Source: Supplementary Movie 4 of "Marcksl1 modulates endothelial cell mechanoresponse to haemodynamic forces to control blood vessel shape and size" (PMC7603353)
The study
The authors raise or remove Marcksl1 in endothelial cells of living zebrafish embryos and in cultured human endothelial cells, and examine cell shape, cell membrane, cortical actin and vessel form, with and without normal blood flow.

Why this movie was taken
It follows endothelial cells with extra Marcksl1b in vessels already carrying blood flow. The embryo is Tg(fli1:Lifeact-mCherry), 54 hours post-fertilization, with mosaic endothelial expression of Marcksl1b-EGFP. Left panel: Marcksl1b-EGFP in magenta, marking the overexpressing cells and their plasma membrane; Lifeact (F-actin) in green; cells that are green only are wild type and serve as internal control. Right panel: one channel in inverted grey, unlabelled, apparently Marcksl1b-EGFP alone. The paper cites the movie for intersegmental vessels and the dorsal aorta; the frames carry no vessel labels. Clock in hours:minutes, 00:00 to 01:45; 106 frames, so about 1 min apart. Scale bar 10 µm.

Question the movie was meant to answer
How do the membrane and outline of Marcksl1b-overexpressing endothelial cells behave over time in perfused vessels, compared with wild-type cells?

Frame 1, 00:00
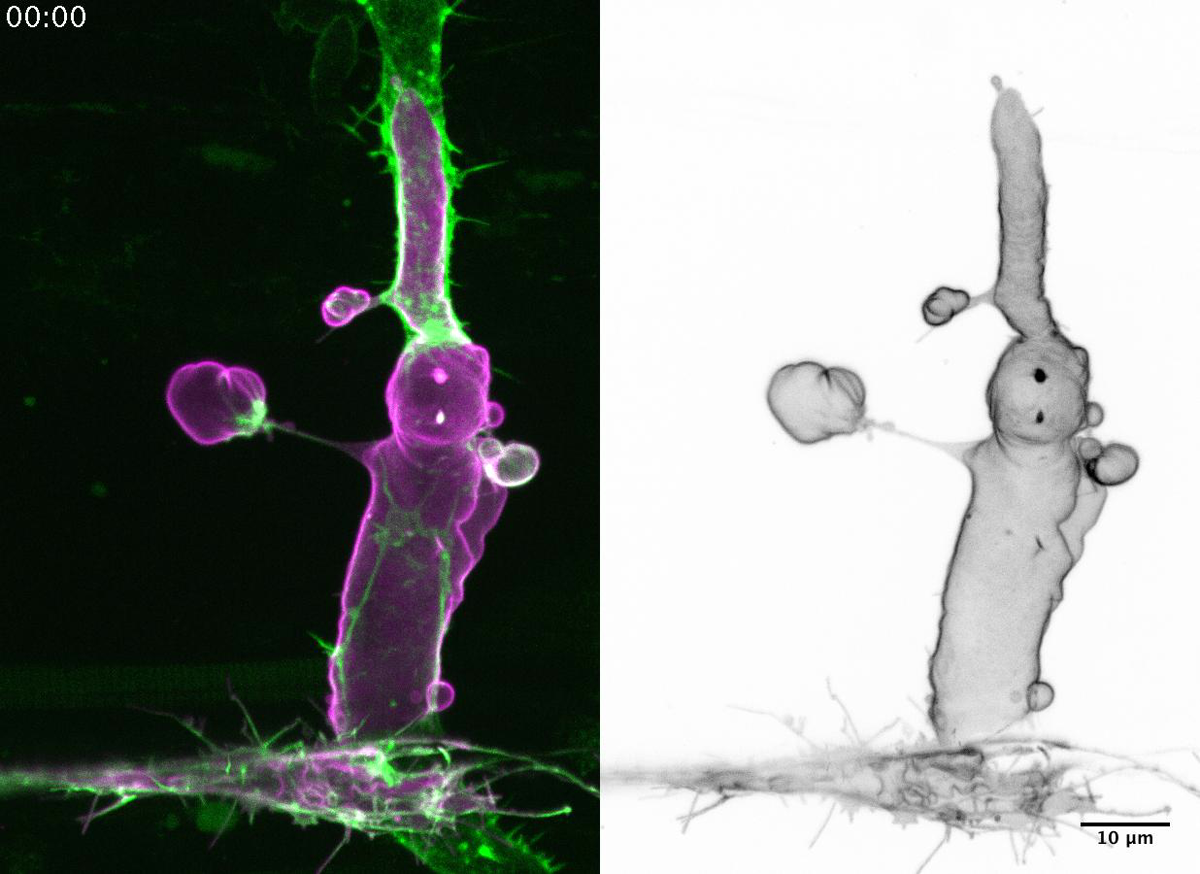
An intersegmental vessel, probably, carries blood up the trunk through a tube of thin endothelial cells. In such cells, a cortical actin mesh tethered to the plasma membrane resists the outward push of blood and cytoplasmic pressure. MARCKS-family proteins bind acidic membrane lipids and actin filaments, so excess Marcksl1b could alter that mesh or its hold on the membrane. Mosaic expression tests this cell by cell.

The overexpressing endothelium is already misshapen. Its lower part is about 12 µm wide, against about 6 µm higher up, with scalloped edges and a rounded bulge next to a Lifeact-rich constriction. Smooth spherical protrusions sit on its flank, and two lobed balloons, the larger about 11 µm across, hang from thin stalks. Most of the large balloon's rim is rich in Marcksl1b-EGFP but poor in Lifeact, as expected of blebs, where membrane bulges ahead of its cortex. Actin is concentrated near its stalk, and smaller spheres on the other flank carry Lifeact around their rims, perhaps a reassembled cortex.

Lifeact-only endothelium above keeps slender, actin-filled filopodia. The crossing cell below also carries Marcksl1b-EGFP yet bears filopodia, so the protein does not abolish them; its identity is uncertain, possibly a parachordal cell. One frame cannot show whether the blebs are growing, retracting or stable.

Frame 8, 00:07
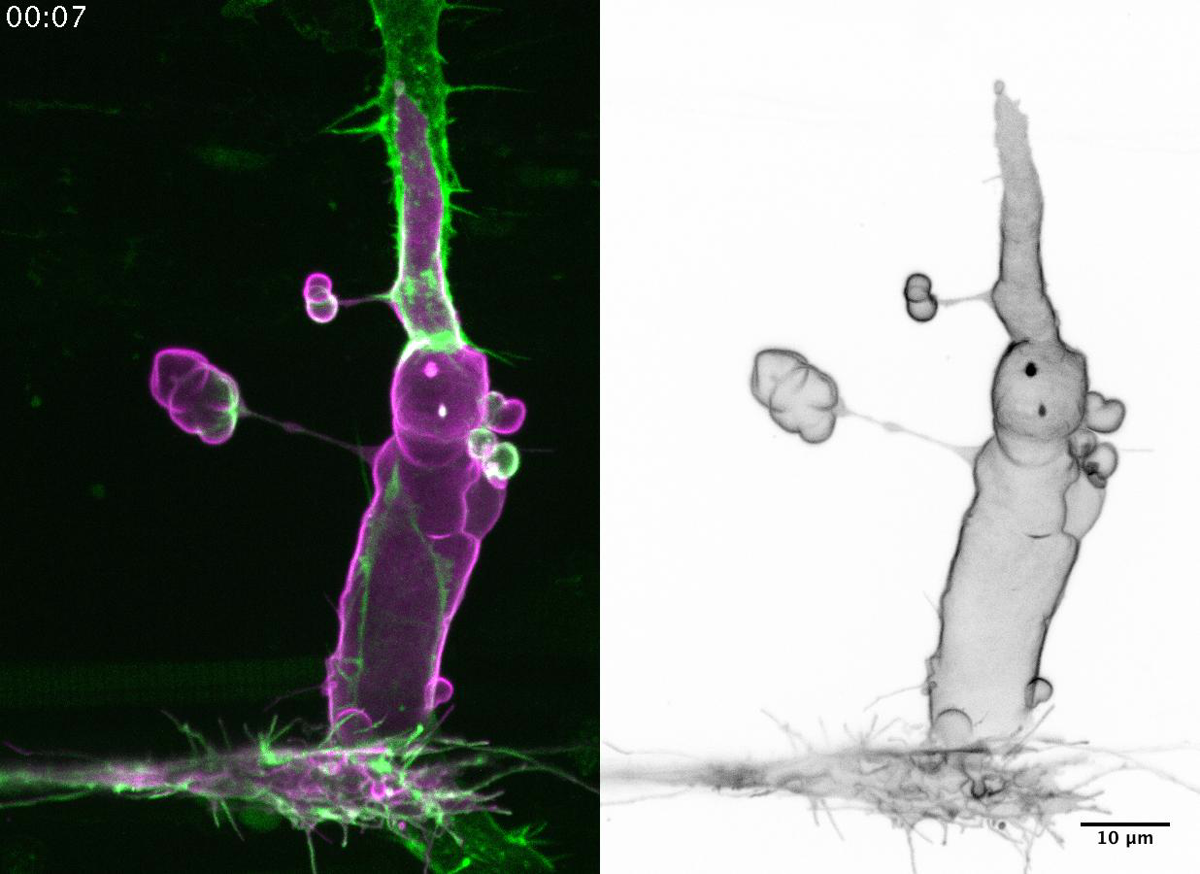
The overexpressing endothelium is actively blebbing, which settles the earlier uncertainty. Beside the rounded bulge, a Lifeact-poor bleb swells within a minute, is gone by 00:04, then another large one forms by 00:06. A minute later it is two lobes, the inner one rimmed with Lifeact. Just below, the actin-coated sphere holds its size for about five minutes, then shrinks from about 5 to 4 µm. This order supports the earlier guess of a reassembled cortex: membrane probably lifts off first, then actomyosin assembles beneath it and pulls it in, as in other blebbing cells.

The stalked balloons are remodelled instead of withdrawn. The large one divides into several lobes, with Lifeact concentrated in those nearest its stalk, and the small one becomes a two-sphere dumbbell. Local contraction probably squeezes fluid between lobes. That fluid may be cytoplasm or blood plasma: in the study's companion recording of another vessel, Marcksl1b-induced blebs contain the dextran that marks the lumen. No lumen marker is present here.

New domes also appear at the tube's base, while the wide tube barely changes calibre; its slender upper part narrows by about 1 µm by 00:06. Lifeact-only endothelium above only extends and retracts filopodia, so blebbing tracks with excess Marcksl1b here.

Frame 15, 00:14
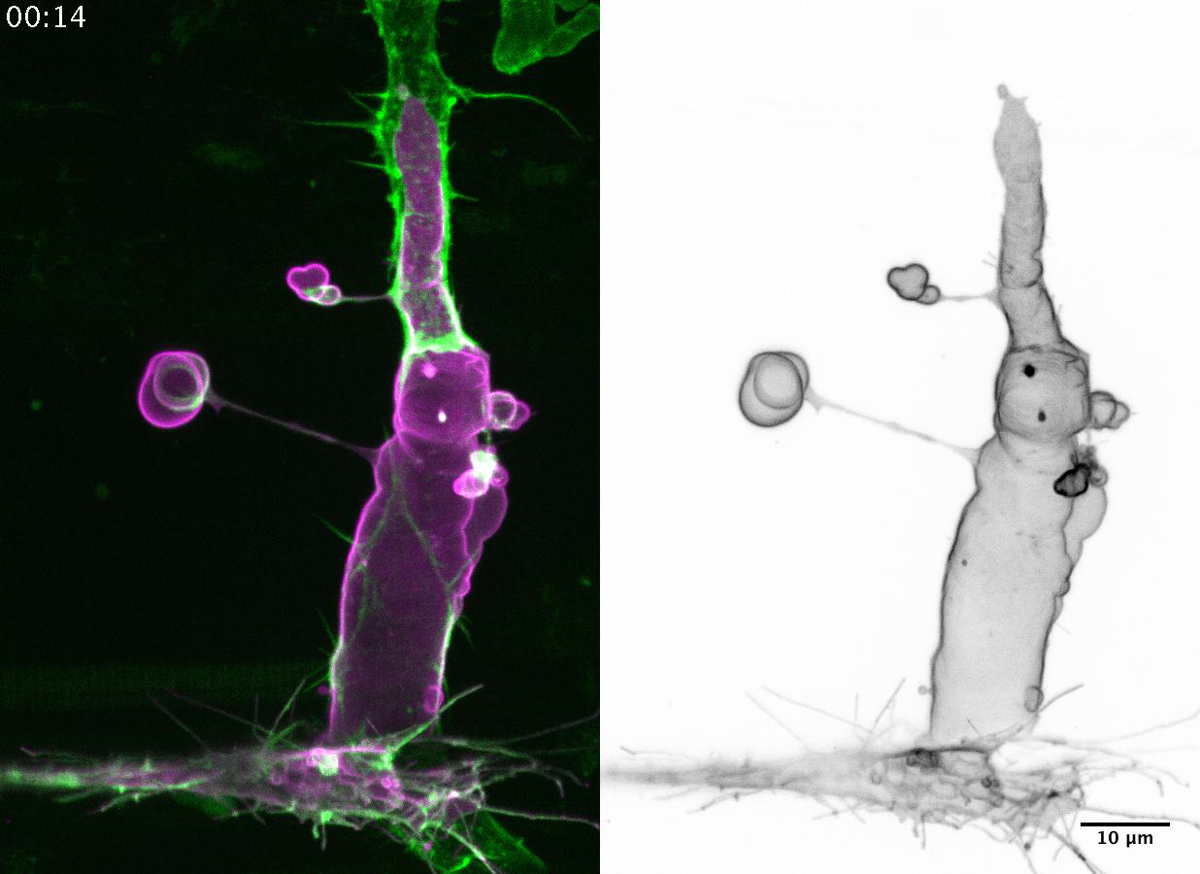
The overexpressing endothelium now cycles fluid within its stalked balloons, supporting the squeezing guess. In the large balloon, the Lifeact-rich stalk side crumples from 00:09 to 00:10 while the Lifeact-poor far lobe stays inflated. A new rounded outline appears by 00:12, and by 00:14 the balloon is two overlapping spheres, the inner partly rimmed with Lifeact. The small balloon fuses its lobes, then alternates which is larger. Actomyosin probably contracts one compartment, and pressure inflates whichever membrane is least supported. The large balloon also moves about 2 µm farther from the vessel on a lengthening stalk, so the contractions do not reel it in.

The blebs beside the bulge repeat the same order: a Lifeact-poor lobe enlarges until about 00:12, then a Lifeact rim forms at its base. Below, the two actin-coated spheres collapse by 00:09 into a dense clump, where Marcksl1b-EGFP also intensifies, probably because membrane folds up; small Lifeact-poor blebs keep emerging from it.

The wide tube keeps its calibre. Lifeact strengthens along its lower edges and a few fine spikes appear there; the spikes lack Marcksl1b-EGFP, so they probably belong to a wild-type neighbour sharing that wall. Lifeact-only endothelium higher up still makes only filopodia, one now about 13 µm long.

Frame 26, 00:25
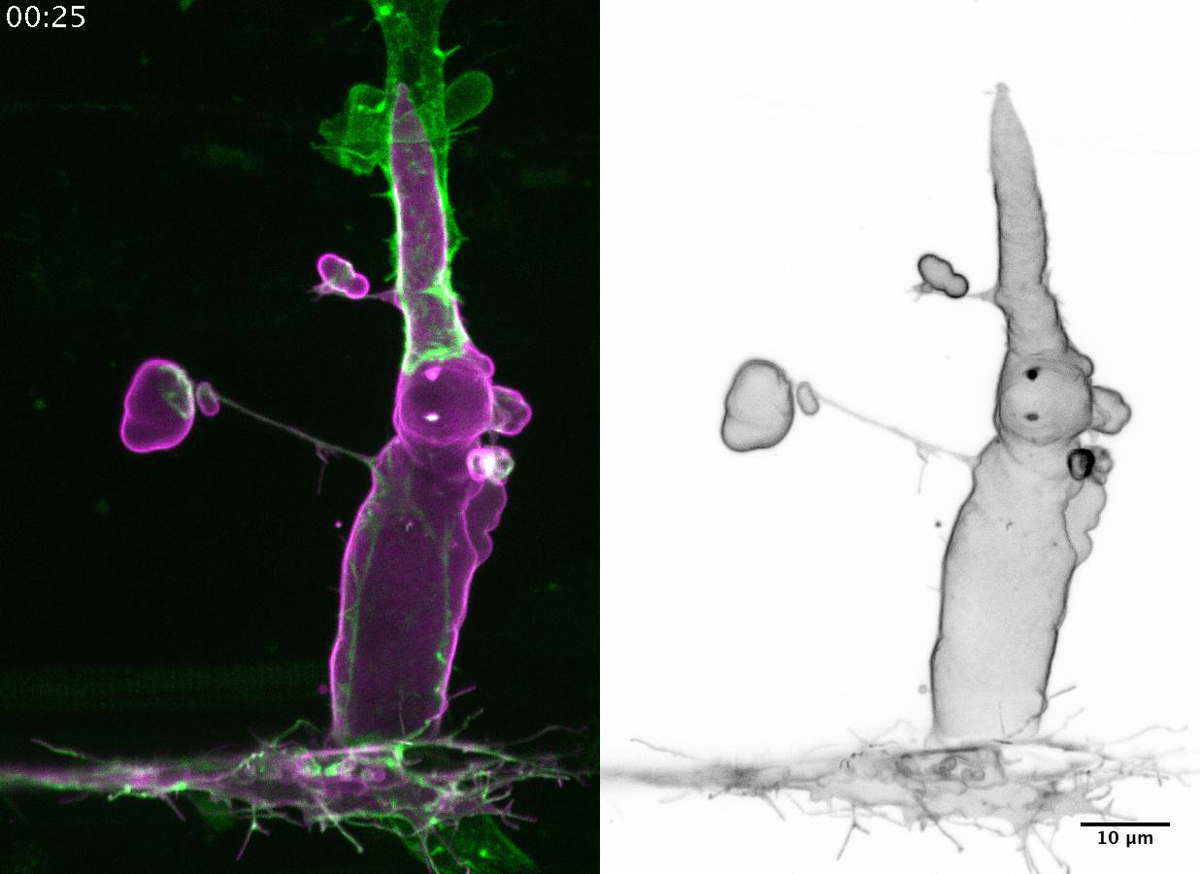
The large balloon stays attached to the overexpressing endothelium while fluid moves into its far side. Its Lifeact-rich compartment beside the stalk shifts and merges while Lifeact-poor lobes swell on the far side, until by 00:25 one smooth body about 10 µm long has Lifeact only on its inner face. A small sphere buds at the stalk tip by 00:20 and by 00:25 looks partly separated from the balloon, but its upper side still abuts it, so local constriction is likely and scission is not shown. The stalk sprouts spikes near its base, so it can still build actin protrusions. The small balloon instead moves about 3 µm toward the vessel as its stalk shortens.

Side blebs keep elongating and withdrawing, while the wide tube holds its calibre.

Meanwhile a Lifeact-only cell reaches the upper vessel by about 00:18 and straddles it by 00:23. Such fast crawling suggests a macrophage or other leukocyte, since some myeloid cells carry a fli1b reporter in other zebrafish embryos (PMC12010910). Its rounded lobe should not be counted as wild-type endothelial blebbing.

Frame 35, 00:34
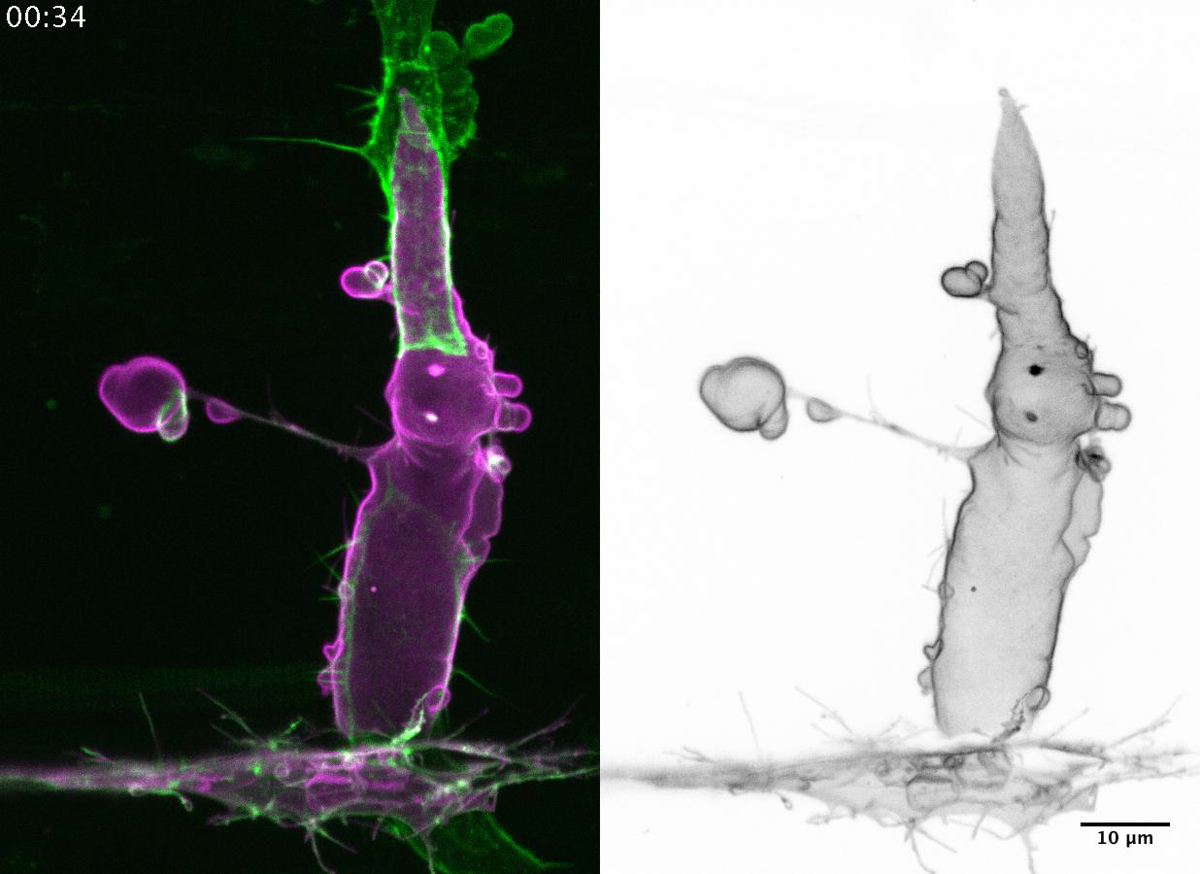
The overexpressing endothelium begins to widen at the neck above its bulge, from about 7.5 to 9.5 µm, and the slender tube above gains up to 1 µm. The Lifeact-rich edge that had spanned the neck, probably a wild-type neighbour's border, no longer covers one flank, where beaded Marcksl1b-rich membrane now shows. Loss of that border's restraint, or pressure on a weak cortex, could open the neck; nothing here reports tension or pressure.

The large balloon is held by a thin stalk that passes the small sphere and reaches the balloon's edge, so that sphere probably sits on the stalk's side. The balloon keeps remodelling fast, three-lobed at 00:26, smooth at 00:28, two-lobed at 00:31. A Lifeact-rich fold by the stalk at 00:30 gives way to small Lifeact-rimmed lobes by 00:32, probably as local contraction drives fluid into the poorly supported far membrane. The small balloon is drawn another 2–3 µm inward, nearly touching the vessel, yet keeps changing lobes, so its retrieval does not quiet its cortex.

Blebs spread along the lower tube, some lasting several minutes, while its middle keeps its calibre. Spikes beside them carry only Lifeact, so they are probably wild-type.

The presumed macrophage slides to one side of the upper vessel. One Lifeact-only filopodium shortens to about 6 µm by 00:31 and regrows to about 12 µm, without blebbing.

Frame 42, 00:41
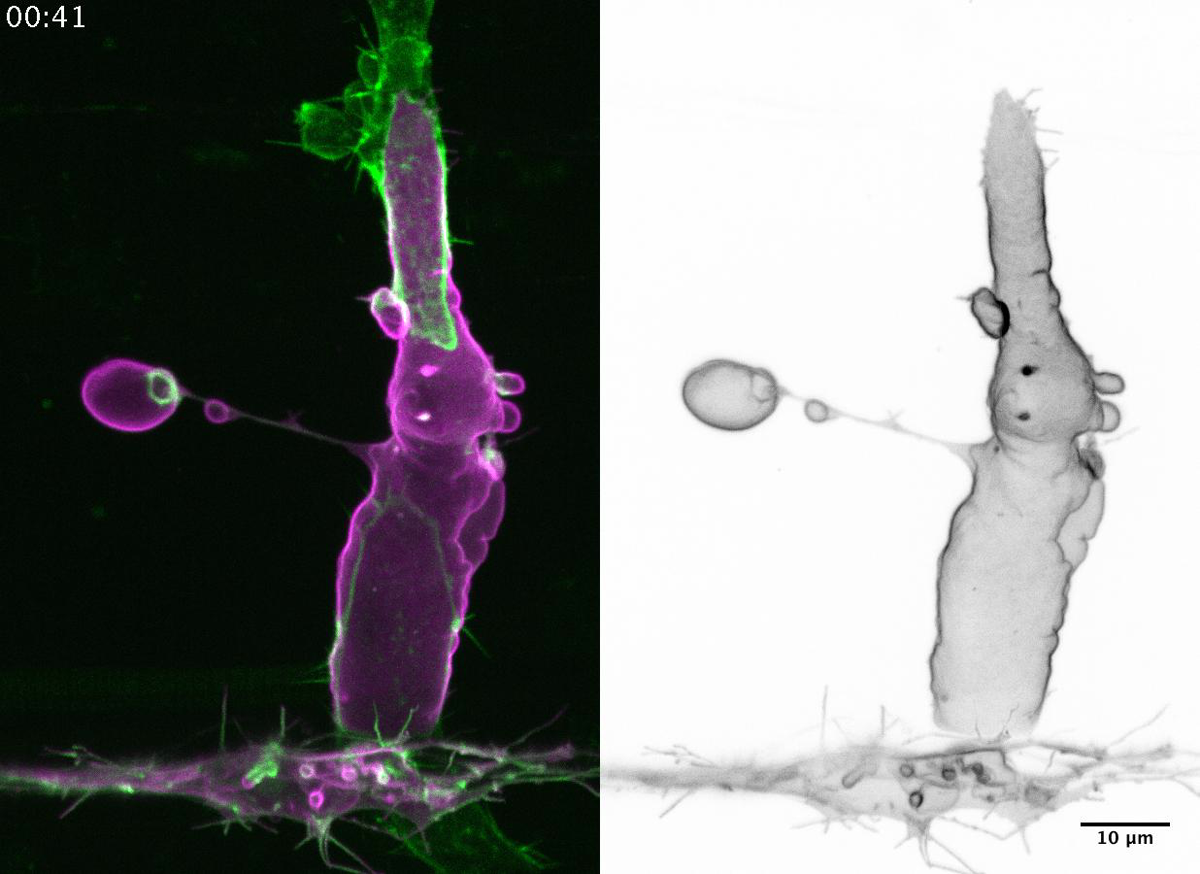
The large balloon's cortex is now cycling in what looks like a repeating contraction. At 00:35, 00:37 and 00:40 the balloon is two spheres, and each time, a minute later, the stalk-side one has shrunk to a small Lifeact-rimmed compartment while the Lifeact-poor far lobe fills out. Rounds two to three minutes apart suggest that membrane inflates, a cortex probably assembles beneath it, and actomyosin squeezes the fluid onward. The stalk nearly keeps its length, so contraction here moves contents without retrieving the balloon.

The small balloon reaches the vessel flank, loses its lobes and gains a fuller Lifeact rim, consistent with cortical repair; whether it has fused back is unclear. The lower tube's blebs have mostly withdrawn by 00:38, so they are reversible.

The overexpressing endothelium is also changing its outline. The neck above the bulge stays open at about 10 µm, the upper tube is now about 7 µm wide and its pointed top has broadened. The lower end rounds and starts to draw away from the crossing cell, uncovering a Lifeact-only segment. Only the middle of the lower tube clearly holds its calibre.

The presumed macrophage crosses back over the upper vessel. The Lifeact-only cell's long filopodium retracts, again without clear blebbing.

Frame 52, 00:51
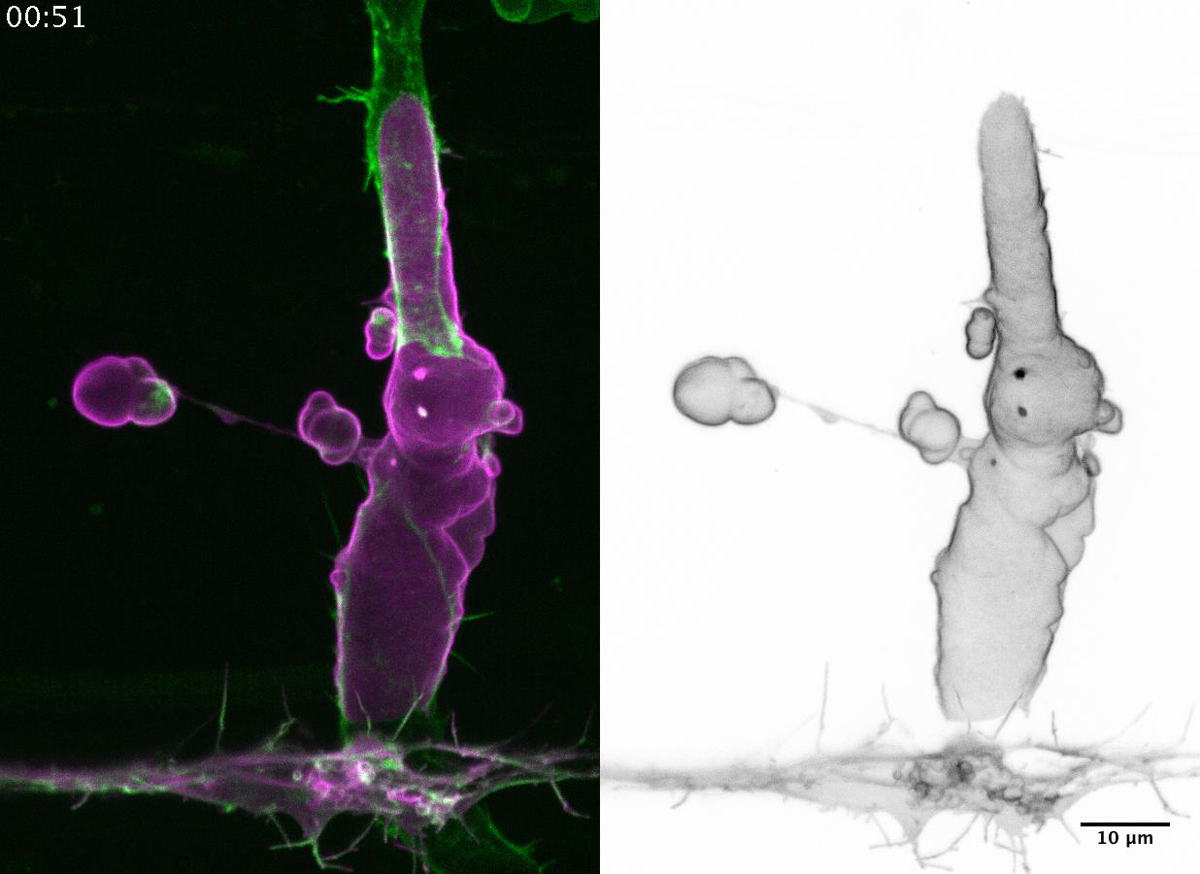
The overexpressing endothelium can form a balloon almost at once: between 00:48 and 00:49 a smooth, Lifeact-poor bleb about 8 µm long emerges beside the base of the stalk, joined by a narrow neck. Fluid was probably driven through a small gap in the cortex, so the membrane swelled widely from a small opening. By 00:51 it has several lobes, some with faint Lifeact at the rim, suggesting cortex is already assembling there.

The large balloon repeats its squeeze at uneven intervals, with two Lifeact-poor spheres at 00:44, a crumpled Lifeact-rich stalk side at 00:46 and a small Lifeact-rimmed compartment at 00:49. The sphere on the stalk flattens by 00:46 and is round again by about 00:50. The small balloon becomes a dumbbell again, so its cortical repair was temporary and it has not fused back.

The neck above the bulge opens further, from about 10 to 12 µm, and scalloped Marcksl1b-rich membrane is uncovered along about half of one upper flank as the Lifeact-rich border, probably a wild-type neighbour's edge, shifts inward. The lower end recedes by a further 1–2 µm. The middle of the lower tube holds its calibre, so the change is regional. The presumed macrophage leaves, and Lifeact-only endothelium still shows only filopodia and spikes.

